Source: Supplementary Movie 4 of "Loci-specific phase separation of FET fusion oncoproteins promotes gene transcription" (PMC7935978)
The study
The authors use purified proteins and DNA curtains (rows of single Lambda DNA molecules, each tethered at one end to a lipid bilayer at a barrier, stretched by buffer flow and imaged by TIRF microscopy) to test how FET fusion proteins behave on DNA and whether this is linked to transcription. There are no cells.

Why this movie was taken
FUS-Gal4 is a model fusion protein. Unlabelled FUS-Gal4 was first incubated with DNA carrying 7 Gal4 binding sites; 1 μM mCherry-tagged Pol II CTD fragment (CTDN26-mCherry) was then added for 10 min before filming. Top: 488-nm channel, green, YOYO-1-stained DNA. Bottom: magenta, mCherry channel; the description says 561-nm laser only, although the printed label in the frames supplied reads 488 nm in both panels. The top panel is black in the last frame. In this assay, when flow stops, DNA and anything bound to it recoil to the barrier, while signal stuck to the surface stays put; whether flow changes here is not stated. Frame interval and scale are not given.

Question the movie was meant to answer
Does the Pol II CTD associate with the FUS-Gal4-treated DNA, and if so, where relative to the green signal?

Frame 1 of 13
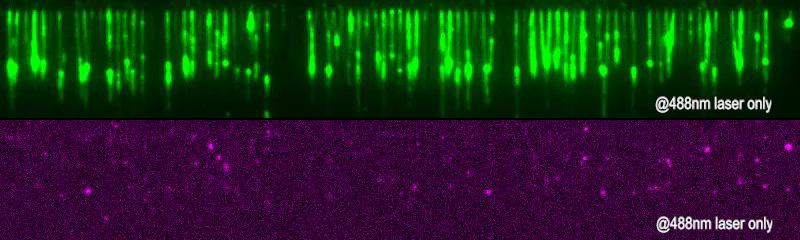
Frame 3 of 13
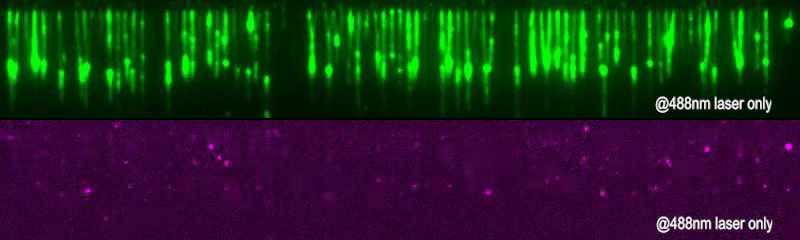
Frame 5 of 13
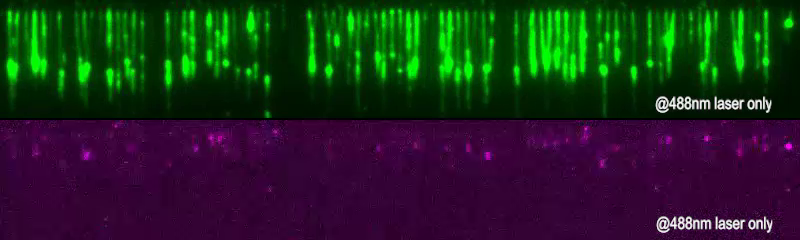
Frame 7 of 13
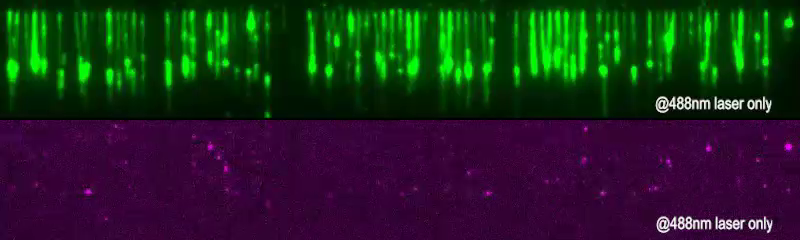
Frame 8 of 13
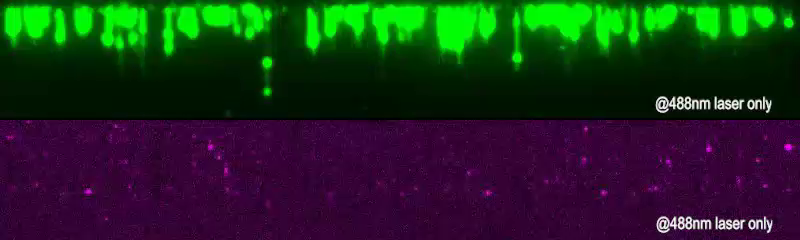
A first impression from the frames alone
CTD loading is strongly uneven and does not follow DNA amount. Seen: about 40% of clumps carry a clear CTD punctum, while about half of the brightest do not, and the same strands stay positive or negative across two CTD recoil cycles. Ten minutes after CTD addition one would expect similar assemblies to load similarly if CTD simply partitions into them. Inference: clumps may differ in FUS-Gal4 content or state, CTD recruitment may be cooperative with a threshold, or CTD may seed its own clusters. Limited mCherry labelling or detection could also create apparent blanks.

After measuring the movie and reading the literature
Polymerase tail loads unevenly on fusion-protein DNA clumps
In one movie the labelled polymerase tail is detectable on 57 of 130 DNA clumps and a few clumps hold most of it; brighter clumps are loaded somewhat more often, and the data cannot tell a broad spread of loads from separate loaded and empty kinds.

What cannot be tested comes first. FUS-Gal4 is unlabelled, CTD was not titrated, and green is clipped in half of the clumps, so neither the scaffold nor the true DNA amount per clump is known. This is one field.

What is seen: CTD rises above DNA-free background on 57 of 130 clumps (44%, interval 36-52%), against 6 of 150 non-clump DNA positions. A tenth of the clumps hold half the signal. The spots belong to the clumps: 19 of 24 mobile bright spots lie within 3 px of one, against 2.2 by chance, and none of 35 testable positive clumps leaves its signal behind on recoil. Strong clumps stay strong, 21 of 23 to the end, and two recoils agree strand by strand at 0.86. Faint clumps are less secure: 28% change call between periods.

The claim that loading does not follow DNA amount is not supported as worded. Overall, CTD rises weakly with green (rho 0.35, interval 0.19-0.49), from 9 of 33 positive in the dimmest quarter to 22 of 33 in the brightest. Against a smooth relation, rho vanishes within clipped and unclipped clumps separately and is not significant among 51 distal clumps. 'Half of the brightest' lack only a strong spot (19 of 33); 11 of 33 are blank.

Are there empty clumps? Clumps chosen as low average 1.6 counts in held-out frames, against 0.17 on background, which may be dim CTD or YOYO-1 leak. One gamma distribution fits exactly as well as a 34% empty class plus a lognormal. Two states are neither shown nor excluded.

The expectation of equal loading is weak too. Fig. 3a draws a wash after CTD, and the group's later EWS-FLI1 protocol gives three minutes. I favour a broad spread of retained loads near the detection limit, on clumps of different FUS-Gal4 content (60%, inferred). Sharp clump states, cooperative loading and aggregates that bind clumps remain open.

Movie 5, with another protein, is milder (77% of 39; rho 0.31, p=0.056) and does not support independence from DNA. No control movie exists.

The paper says 'extensively', marks some clumps and plots efficiency near 0.38 for EWS-FLI1. Response Fig. 3.3g shows EWS-ATF1 likewise, without loads. PMC10195810 defines this efficiency. What is left is the per-clump spread for FUS-Gal4: real, modest, and of unsettled cause.

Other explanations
1. Clump kinds that differ sharply in FUS-Gal4 amount or state (about 20%). For: persistent differences; zero-class fit allowed. Against: one-class fit equally good; no FUS-Gal4 channel.
2. Cooperative or threshold CTD loading, or CTD self-seeding (about 10%). For: long tail; zero-class fit. Against: no titration here; not required by the distribution.
3. Pre-formed CTD aggregates landing on DNA (about 10%). For: some magenta spots are immobile (e.g. x=116, y=6; x=105, y=98), so stuck material exists; Supp. Fig. 4a stills show scattered spots. Against: 19 of 24 mobile bright spots are on clumps v 2.2 by chance; non-clump DNA 4%. Aggregates that bind clumps specifically are not excluded.
4. Noise, compression or bleaching alone: rejected for strong clumps (split-half 0.76, retention 0.97), not for the 28% that change call.
5. YOYO-1 leak: cannot make the strong spots, since 19 of 33 brightest clumps lack them; may make the faint DNA-correlated signal. The group's protocol warns of leak. Not separable without a YOYO-only movie.

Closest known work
PMC10195810 (opened, passages), nearest: same group, same assay with EWS-FLI1; defines recruitment efficiency as mobile colocalized CTD puncta over total DNA, gives the wash and reuses the efficiency plot. Same: only a fraction of DNAs load. Differs: no distribution of load per clump and no comparison with YOYO-1 in the passages read.
PMC7935978 (source, opened): same, plus Fig. 3h positions.
PMC10519987 (abstract only): CTD self-coacervation; bulk lead for rival 2.
PMC8474054 (abstract only): varied Pol II clusters on chromatin in zebrafish; distant analogue.
Left as new: a per-clump number for FUS-Gal4 (57 of 130, Gini 0.68, rho 0.35 with clipped green), a quantitative detail.

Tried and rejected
Noise, bleaching and registration as full explanations: rejected. Chance overlap: rejected, 19 of 24 v 2.2. Surface-stuck signal: none in the 35 testable positive clumps. Strict proportionality to displayed green: rejected, clipping caveat. Two populations: not required. 'No relation to DNA': rejected overall, though no relation is seen within saturation classes or among 51 distal clumps. Movie 7: unusable. Isolated clumps (104): 45% positive, rho 0.33.

